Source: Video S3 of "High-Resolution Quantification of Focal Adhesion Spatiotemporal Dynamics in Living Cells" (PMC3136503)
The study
The authors build software that automatically detects, outlines and tracks focal adhesions (protein complexes linking a cell to its surroundings) in TIRF time-lapse images of living NIH 3T3 mouse fibroblasts plated on fibronectin, and measures their size, shape, intensity, position and turnover.

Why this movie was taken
Most of the work uses EGFP-Paxillin; this is the example for a second adhesion protein, FAK, to test whether the method applies to other labels. A cell expressing EGFP-FAK, with no other treatment stated, is filmed by TIRF with a 60x objective. Left panel: normalized raw EGFP-FAK fluorescence (grey; brighter means more labelled FAK close to the coverslip). Right panel: the same cell with each detected adhesion outlined; a colour identifies one tracked adhesion and stays the same for it through the movie, and does not report intensity or age. Images were taken once per minute; no clock is printed. The file has 125 frames. Scale bar 10 µm.

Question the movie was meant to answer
Can individual FAK-labelled adhesions be detected and followed over time, and how do their number, position, shape and brightness behave?

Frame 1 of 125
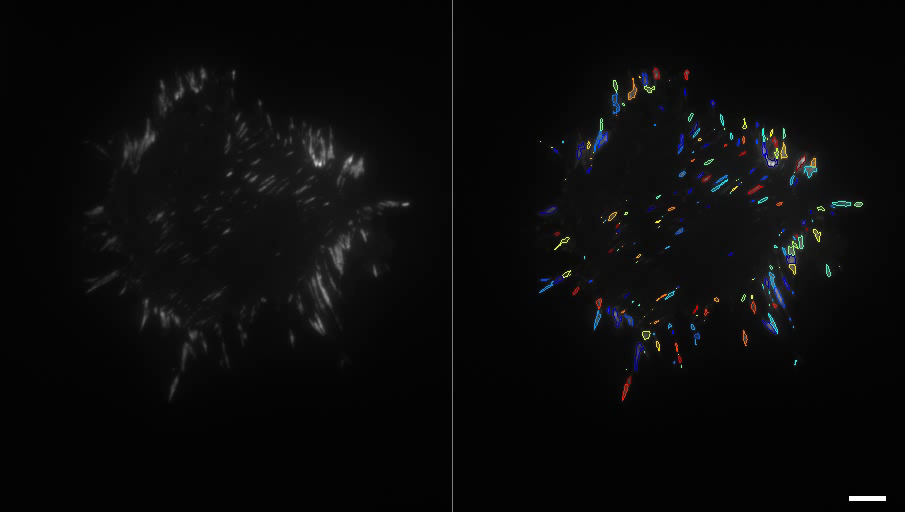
This NIH 3T3 fibroblast grips fibronectin through focal adhesions, where clustered integrins span the membrane and couple, through proteins such as talin and vinculin, to contractile actin. FAK is a tyrosine kinase that docks in these complexes, largely by binding paxillin. In other work, adhesion and force activate FAK, and its signalling with Src promotes adhesion turnover, so EGFP-FAK marks where the kinase gathers but not whether it is active. Adhesions normally form near protruding edges, then either disassemble or lengthen under actomyosin pull. The experiment asks whether FAK reports this cycle well enough for each adhesion to be tracked from birth to loss.

The cell is already well spread, about 80–90 µm across, and anchored on all sides. Its strongest FAK accumulations lie at the periphery, many elongated roughly radially, as expected if stress fibres pull them inward. Beneath the cell body, smaller, fainter adhesions share an oblique alignment, probably following a common set of actin bundles, though actin is unlabelled. A long adhesion at the tip of a narrow extension suggests a tethered process, either a retracting tail or a new protrusion. No single front is obvious yet; one frame cannot show which edges are advancing. In crowded clusters, neighbouring outlines may divide one continuous plaque.

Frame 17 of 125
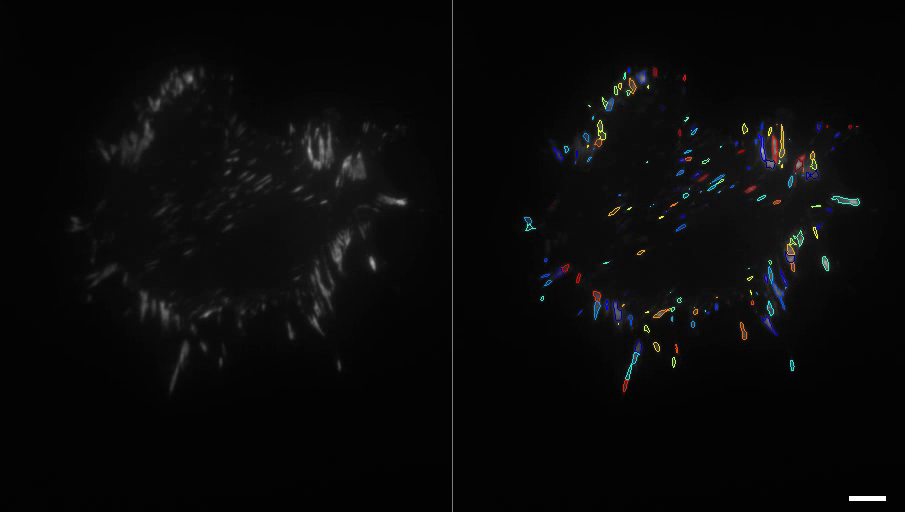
The fibroblast is remodelling its anchorage unevenly over these 16 minutes, adding FAK-rich contacts at some edges while dismantling others. On the left flank and beyond the upper-right cluster, small new adhesions appear outside the earlier ones, the latter only in the last few minutes, so these edges are probably protruding. In that upper-right cluster, established adhesions lengthen into parallel streaks, consistent with maturation under actomyosin pull, though force is not measured.

Along the edge between the upper lobe and this cluster, many small adhesions fade or vanish and the faint diffuse FAK that marks the cell margin draws back by several micrometres. The cell is therefore probably retracting here as it releases those contacts, although membrane lifting out of the TIRF field could contribute. Beneath the cell body, fewer, still obliquely aligned adhesions remain, which suggests disassembly.

The contact on the rightmost extension and an isolated one below it brighten in place, so FAK is accumulating on stable anchors. The long lower process keeps its grip, but its single tip outline becomes two, probably a segmentation change rather than a birth.

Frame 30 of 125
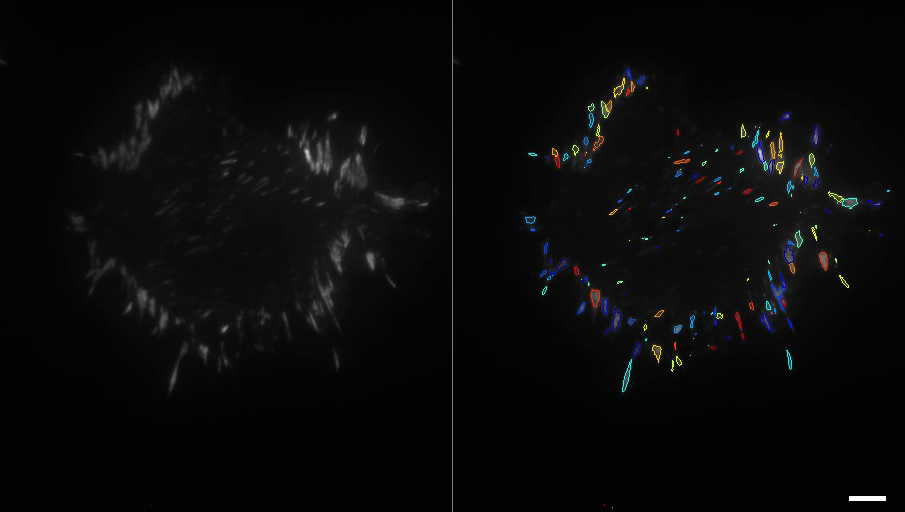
The fibroblast keeps pushing its right side outward and converting some young contacts into longer adhesions. Beyond the rightmost extension, FAK gathers at new distal sites late in the interval while the older plaque behind them dims, so this process is probably advancing past its former anchor. Below it, a contact appears outside the isolated anchor within about four minutes and becomes an elongated streak. Outside the upper-right cluster, one young adhesion lengthens while the outermost ones disappear, showing that only some are stabilised, probably those that couple to contractile actin.

Along the flank between the upper lobe and that cluster, contacts keep vanishing, and many beneath the cell body become smaller or fainter, consistent with continuing disassembly.

The lower process's tip regains one outline within two minutes, supporting the earlier segmentation explanation. Likewise, the isolated right anchor changes track identity while staying in place: probably a tracking break, not turnover.

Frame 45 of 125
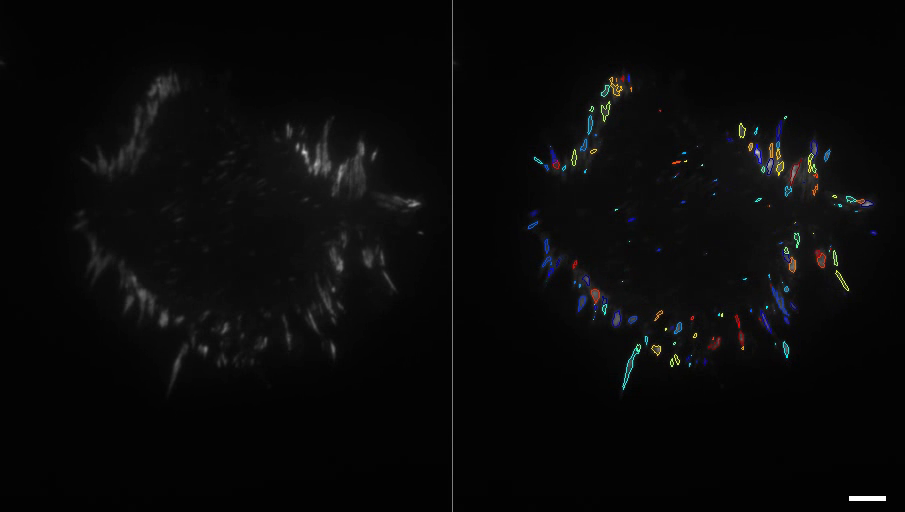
The fibroblast is shifting its FAK-rich grip further to the periphery. Beneath the cell body, the obliquely aligned contacts fade progressively over these 15 minutes until few remain outlined, while many edge adhesions persist. That contrast favours local disassembly over general bleaching, although membrane lifting remains possible and faint remnants fall below detection.

Along the lower margin, a row of small contacts appears beyond the older ones from about frame 40, so this edge is probably protruding too. In the upper-right cluster, a young outer contact lengthens inward into a streak, and the upper-left lobe's patches become longer and more continuous, probably as adhesions mature along contractile actin.

Other anchors weaken: the lower-right outlying adhesion shortens from its distal end, suggesting retraction or sliding, and the isolated right anchor dims as the contact outside it lengthens. On the rightmost extension, FAK now concentrates near the tip but its outermost site is gone, so the advance inferred earlier has probably stalled.

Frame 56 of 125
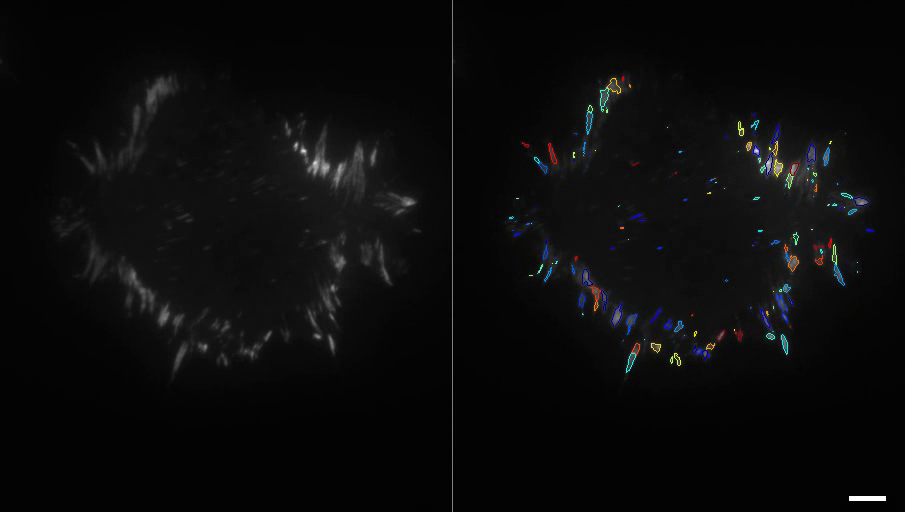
The fibroblast is now extending its left flank: from about frame 51 a cluster of small FAK-positive contacts forms outside the older adhesions there, consistent with a new protrusion. At the adjacent corner of the upper-left lobe, another contact appears farther out while one just inside it lengthens, whereas the lobe's inner contacts dim and drop out of detection, so FAK-rich grip is moving outward there.

The lower process goes the other way. Its adhesion splits into two outlines, then loses the distal part by frame 54, leaving a shorter contact nearer the cell body. This favours a retracting tail over a new protrusion, with disassembly at its outer end. A long streak on the lower margin also shrinks to a remnant, and the isolated right anchor fragments.

Beneath the cell body, the decline was not one-way: one oblique contact enlarges by about frame 51 and persists, so FAK can still assemble there. FAK also strengthens at the rightmost extension's tip without clear advance, consistent with reinforcement.

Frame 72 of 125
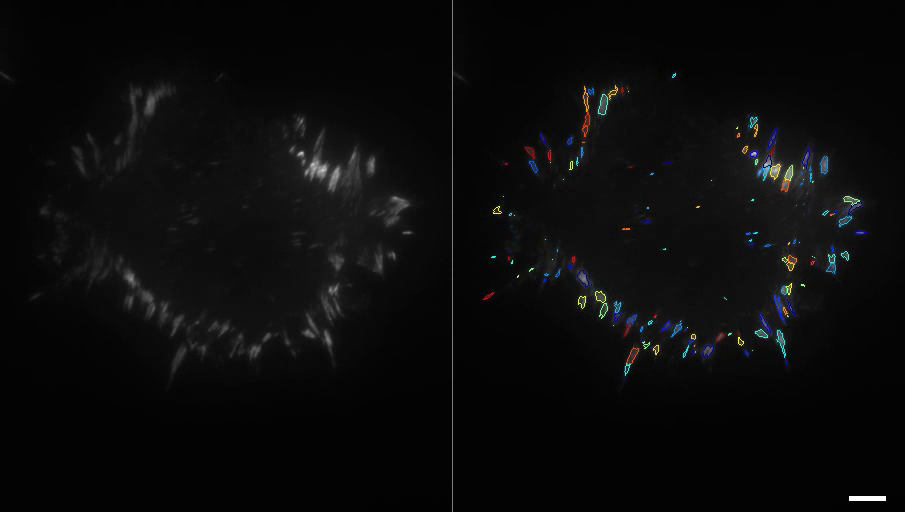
The fibroblast's left side keeps reaching outward while its right side draws inward. On the left flank, small FAK contacts persist farther out and a separate streak appears beyond them by about frame 69. The older adhesions behind them become a broader, dimmer fan that loses most of its outlines but keeps much of its FAK, so they are remodelled and weakened rather than simply released. The upper-left lobe also builds a long streak along its outer side from about frame 61, probably an adhesion maturing along contractile actin.

On the right, the extension's tip plaque spreads into a fan of short streaks that moves 1–2 µm nearer the cell body. Its total FAK hardly changes, so this grip is probably sliding or being remodelled under tension, not let go. The isolated anchor fades to a remnant and its elongated neighbour shortens, although a small contact forms outside it by frame 64.

Along the lower margin, the outermost young contacts vanish while those farther in persist, so that advance was only partly stabilised. The lower process shows little further withdrawal, suggesting its retraction has paused. Beneath the cell body, the oblique contacts that returned earlier hold on, so central loss has paused too.

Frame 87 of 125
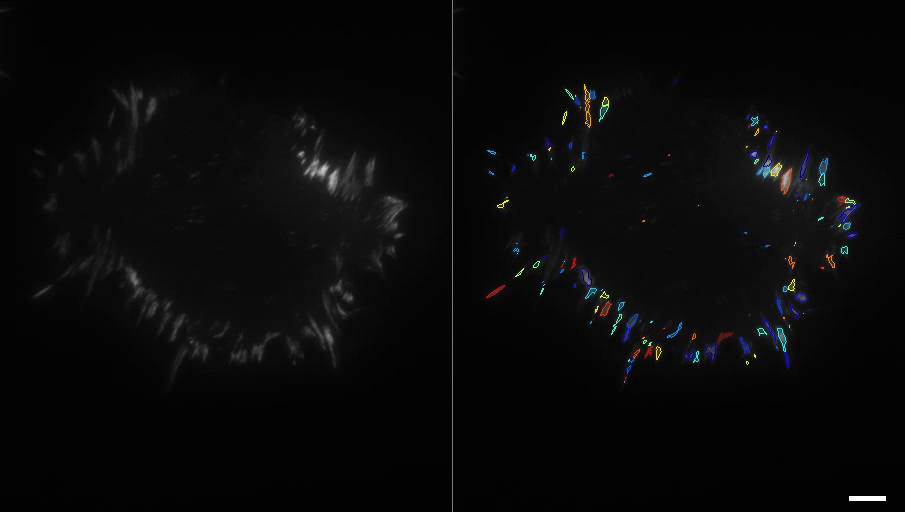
The fibroblast carries the upper part of its left flank further out, again building FAK contacts outside older ones that it lets go. There, a small contact appears beyond the others by about frame 77 and persists, while the two larger adhesions behind it dim and largely drop out of detection. On the outer side of the upper-left lobe, new slender streaks form from about frame 79, oriented obliquely to the older long one. The streak at the lower-left brightens and lengthens in line with contacts behind it, perhaps along one actin bundle under tension.

In the upper-right cluster, FAK becomes somewhat brighter and two abutting outlines become one by frame 85, through either adhesion growth or segmentation of a continuous plaque. Just below the right extension, the outermost contact keeps its FAK but slides about 2.5 µm toward the cell body, and the extension's tip draws in with it, as expected if actomyosin is pulling this side inward. Adhesions below them shrink. On the lower-right flank, however, new contacts gather from about frame 79 at a margin already fringed by diffuse FAK, probably a local protrusion.

The lower process's adhesion dims by roughly 40% but stays a continuous streak of the same length, so FAK is thinning out on a grip that holds; its broken outlines reflect falling contrast. Contacts beneath the cell body thin out again.

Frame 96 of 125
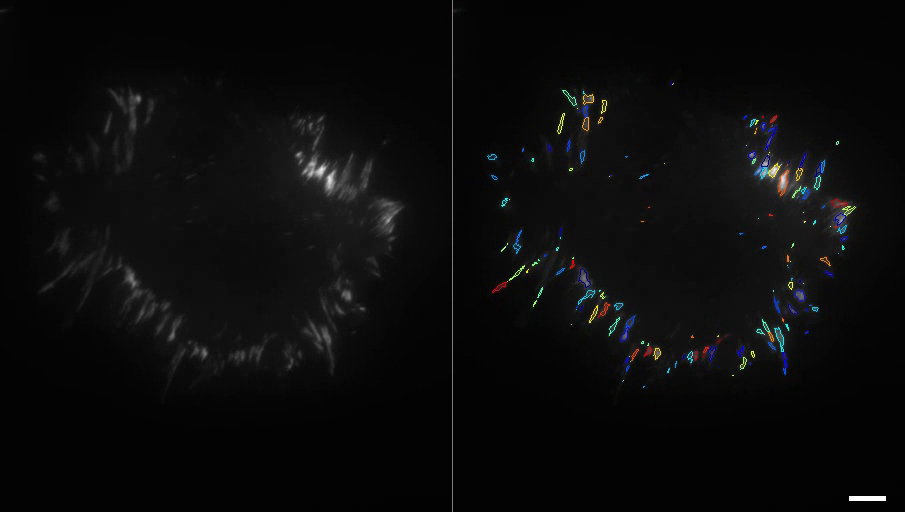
The fibroblast starts new small grips at its lower margin and beyond the upper-right cluster, while its long adhesions hold. Beyond that cluster, a tiny FAK contact appears by frame 93 and persists. Faint FAK spreads just outside the row beside the lower process from about frame 92 and gathers into small contacts by frame 96, and another contact holds outside the lower-right flank. These are probably nascent adhesions under renewed protrusion. In the cluster itself, the outer streaks remain continuous although their outlines split, and FAK builds up at their inner ends, so these adhesions are probably extending along the actin that pulls on them. The brightest adhesions stay put.

In the upper-left lobe, the long streak is outlined in two pieces from about frame 91, but its FAK stays continuous and its upper half brightens, so the break is a segmentation change. Its inner neighbour does dim, leaving the lobe's grip more on its outer side. The lower-left streak loses its outer end as the contact behind it lengthens, so the tension suggested earlier may now be drawing that grip inward by sliding or distal disassembly.

The lower process is barely outlined, yet its streak keeps its FAK and its tip reaches about 2 µm farther out by frame 93. Its adhesion therefore persists, and its earlier retraction has reversed slightly.

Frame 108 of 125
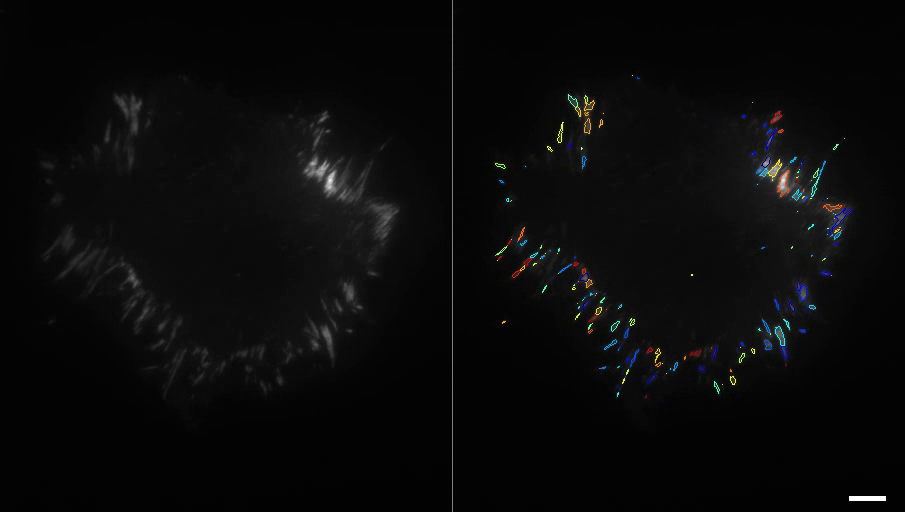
The fibroblast reopens its lower margin to protrusion while pulling in grip on the lower left. Between the lower process and the lower-right flank, diffuse FAK spreads beyond the older row first, and new contacts form within it from about frames 98–100 and enlarge, the order expected if a thin lamella advances and then grips. Beside the process, a faint haze pushes about 6 µm farther out between frames 104 and 108, roughly 1.5 µm per minute, with no firm contact at its front yet. The process's own adhesion stays in place as two thin parallel streaks of steady FAK; its outlines join around frame 104 and break again by frame 108 without matching gain or loss.

The lower-left streak shifts progressively toward the cell body, supporting sliding, with FAK perhaps lost distally and added proximally under tension. An isolated contact appears well outside it by frame 102 and persists.

In the upper-right cluster, two outlines merge along an outer streak that was already continuous, while the tiny distal contact elongates in line with it and persists, suggesting that some young grip is maturing. Most remaining contacts beneath the cell body disappear by frame 102, leaving adhesion almost wholly peripheral.

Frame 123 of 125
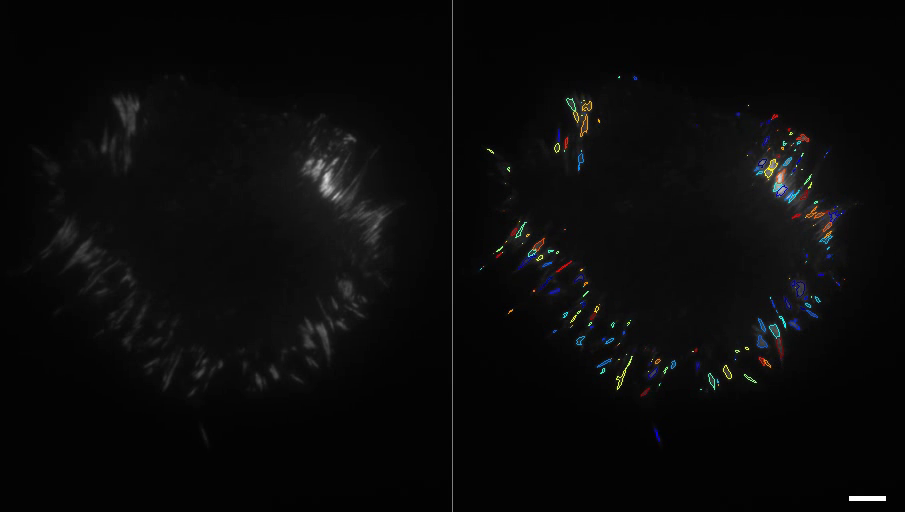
The fibroblast reaches out with a slender process beyond its lower margin and anchors it. The haze there extends about 6 µm farther and narrows into a thread by about frame 113. FAK then gathers in a short streak at its far end, clear from about frame 116 and brightening, roughly 10 µm outside the nearest contacts. The process probably gripped fibronectin through new integrin clusters. From frame 118 the thread fades and the streak moves 1–2 µm back toward the cell, as expected if the new anchor is now under tension. Beside it, the older lower process's adhesion remains, now outlined as one long streak from frame 111.

The upper-right cluster adds many small outer FAK contacts from about frame 113. Its long outer streak stays connected to the distal contact but dims in its middle part, so its broken outlines overstate the change. Its brightest plaque is also divided into several outlines without obvious loss of FAK. The tip of the right extension meanwhile draws in by about 2 µm.

On the left flank, slender distal contacts appear between about frames 113 and 121, and the parallel streaks farther down brighten, so this side is strengthening its grip. The isolated lower-left contact and the two new lower-margin contacts shift slightly inward, suggesting sliding under tension. Almost no contacts remain outlined beneath the cell body.

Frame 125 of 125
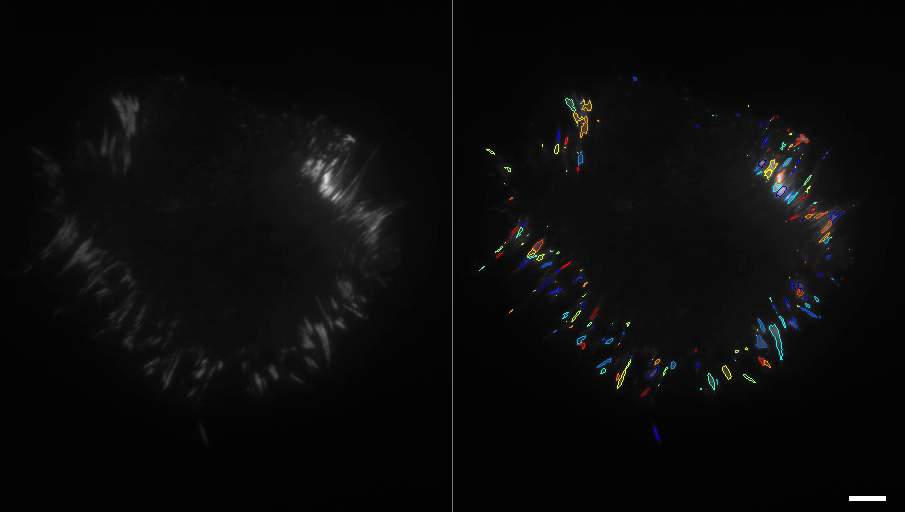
The fibroblast keeps its peripheral grip essentially unchanged over these last two minutes, which fits the slower pace of growth and loss seen earlier. FAK stays concentrated at the far end of the slender lower process, so that new anchor has now lasted about nine minutes; it is still faint but has been gaining FAK. In the patch of small contacts outside the upper-right cluster, outlines flicker although most of the FAK spots persist, so these are not births or deaths.

On the lower-right flank, two aligned outlines become one along an already continuous FAK streak, while a rounded plaque nearby is divided in two. Both are probably segmentation changes rather than fusion or splitting.

Over about two hours, the cell has lost nearly all detected grip beneath its body while repeatedly renewing it around the edge. Its outermost contacts advanced about 14 µm on the left and, after a brief early extension, drew in about 10 µm on the right, so its footprint shifted leftward without a single lasting front. Many FAK adhesions can be followed, but outlines in crowded or dim plaques are less reliable as individual adhesions.

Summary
Focal adhesions link integrins on fibronectin to contractile actin, and FAK docks in them, largely through paxillin (PMC2246129). They tend to form near protruding edges, then either disassemble or lengthen as myosin-driven actin flow pulls on them (PMC3726642). Over about 124 minutes this already spread fibroblast moved its FAK-rich grip from the whole underside to the periphery. Beneath the cell body, clear oblique contacts fell to well under half by frame 45 (44 min), held at that level, partly rebuilt, until about frame 75, and were almost gone by frame 108 (107 min).

The edges kept turning over locally. The left flank advanced about 10 µm between frames 51 and 72, building contacts outward in front of older ones. The right extension pushed out about 5 µm by frame 27, then drew in about 10 µm by the end, its grip sliding or being rebuilt inward while keeping most of its FAK until about frame 108. Upper-right adhesions gained FAK almost throughout. The lower margin advanced, partly failed, and reopened from about frame 92, and a slender process beyond it anchored at its end by frame 116. The footprint thus shifted leftward, probably by protrusion on one side and actomyosin pull on the other, but no single front lasted. Neither actin nor force was imaged.

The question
The movie answers this partly, and mainly yes. Separated FAK adhesions are detected and can be followed as they form, lengthen, dim or slide: the right-side contact growing over frames 17–30, the left-flank contacts at frames 51–87, the contact below the right extension sliding inward over frames 69–87, and the lower-left streak at frames 87–108. Detected contacts become far fewer beneath the body but stay numerous at the edge (frames 1, 45, 108 and 125). Shapes range from dots to long radial streaks, and brightness changes locally, rising in the upper-right cluster as others fade. Crowded or faint adhesions are less reliable: outlines split, merge, vanish or change identity without matching FAK change (frames 17–30, 123–125). The lower process around frame 96, the upper-left streak around frame 91 and the upper-right streak after frame 111 all seem to break up when their FAK remains. The movie alone gives no accuracy, rates or comparison with paxillin.

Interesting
Central FAK contacts disappear while peripheral ones are renewed. The cell may be concentrating its grip where tension is high. Diffuse FAK beneath the body stays at nearly the same level while the contacts vanish, which argues against the membrane simply lifting away, and the brightening edge argues against bleaching. I am confident that central FAK clusters are lost, but less so that whole adhesions are, since FAK alone could leave. Imaging FAK with paxillin and a membrane marker in TIRF would separate these.

The edge between the upper-left lobe and the upper-right cluster sheds its contacts and draws back in the first half hour, then creeps outward again by about 5 µm by the end with only tiny, faint FAK spots. It may advance with little local grip, held by the strongly anchored corners on either side. The movement is clear; its cause is a guess. Labelling actin and membrane, and cutting the edge by laser, would test whether it is pushed or passively spreads.

The lower process's adhesion loses about half its FAK between frames 56 and 87, yet persists as a continuous streak, and its tip then moves slightly outward. FAK content and hold may therefore be partly independent, for example if talin and integrin stay while FAK leaves. My confidence in the dimming is high and in the explanation low. Two-colour FAK and integrin or talin imaging could tell.

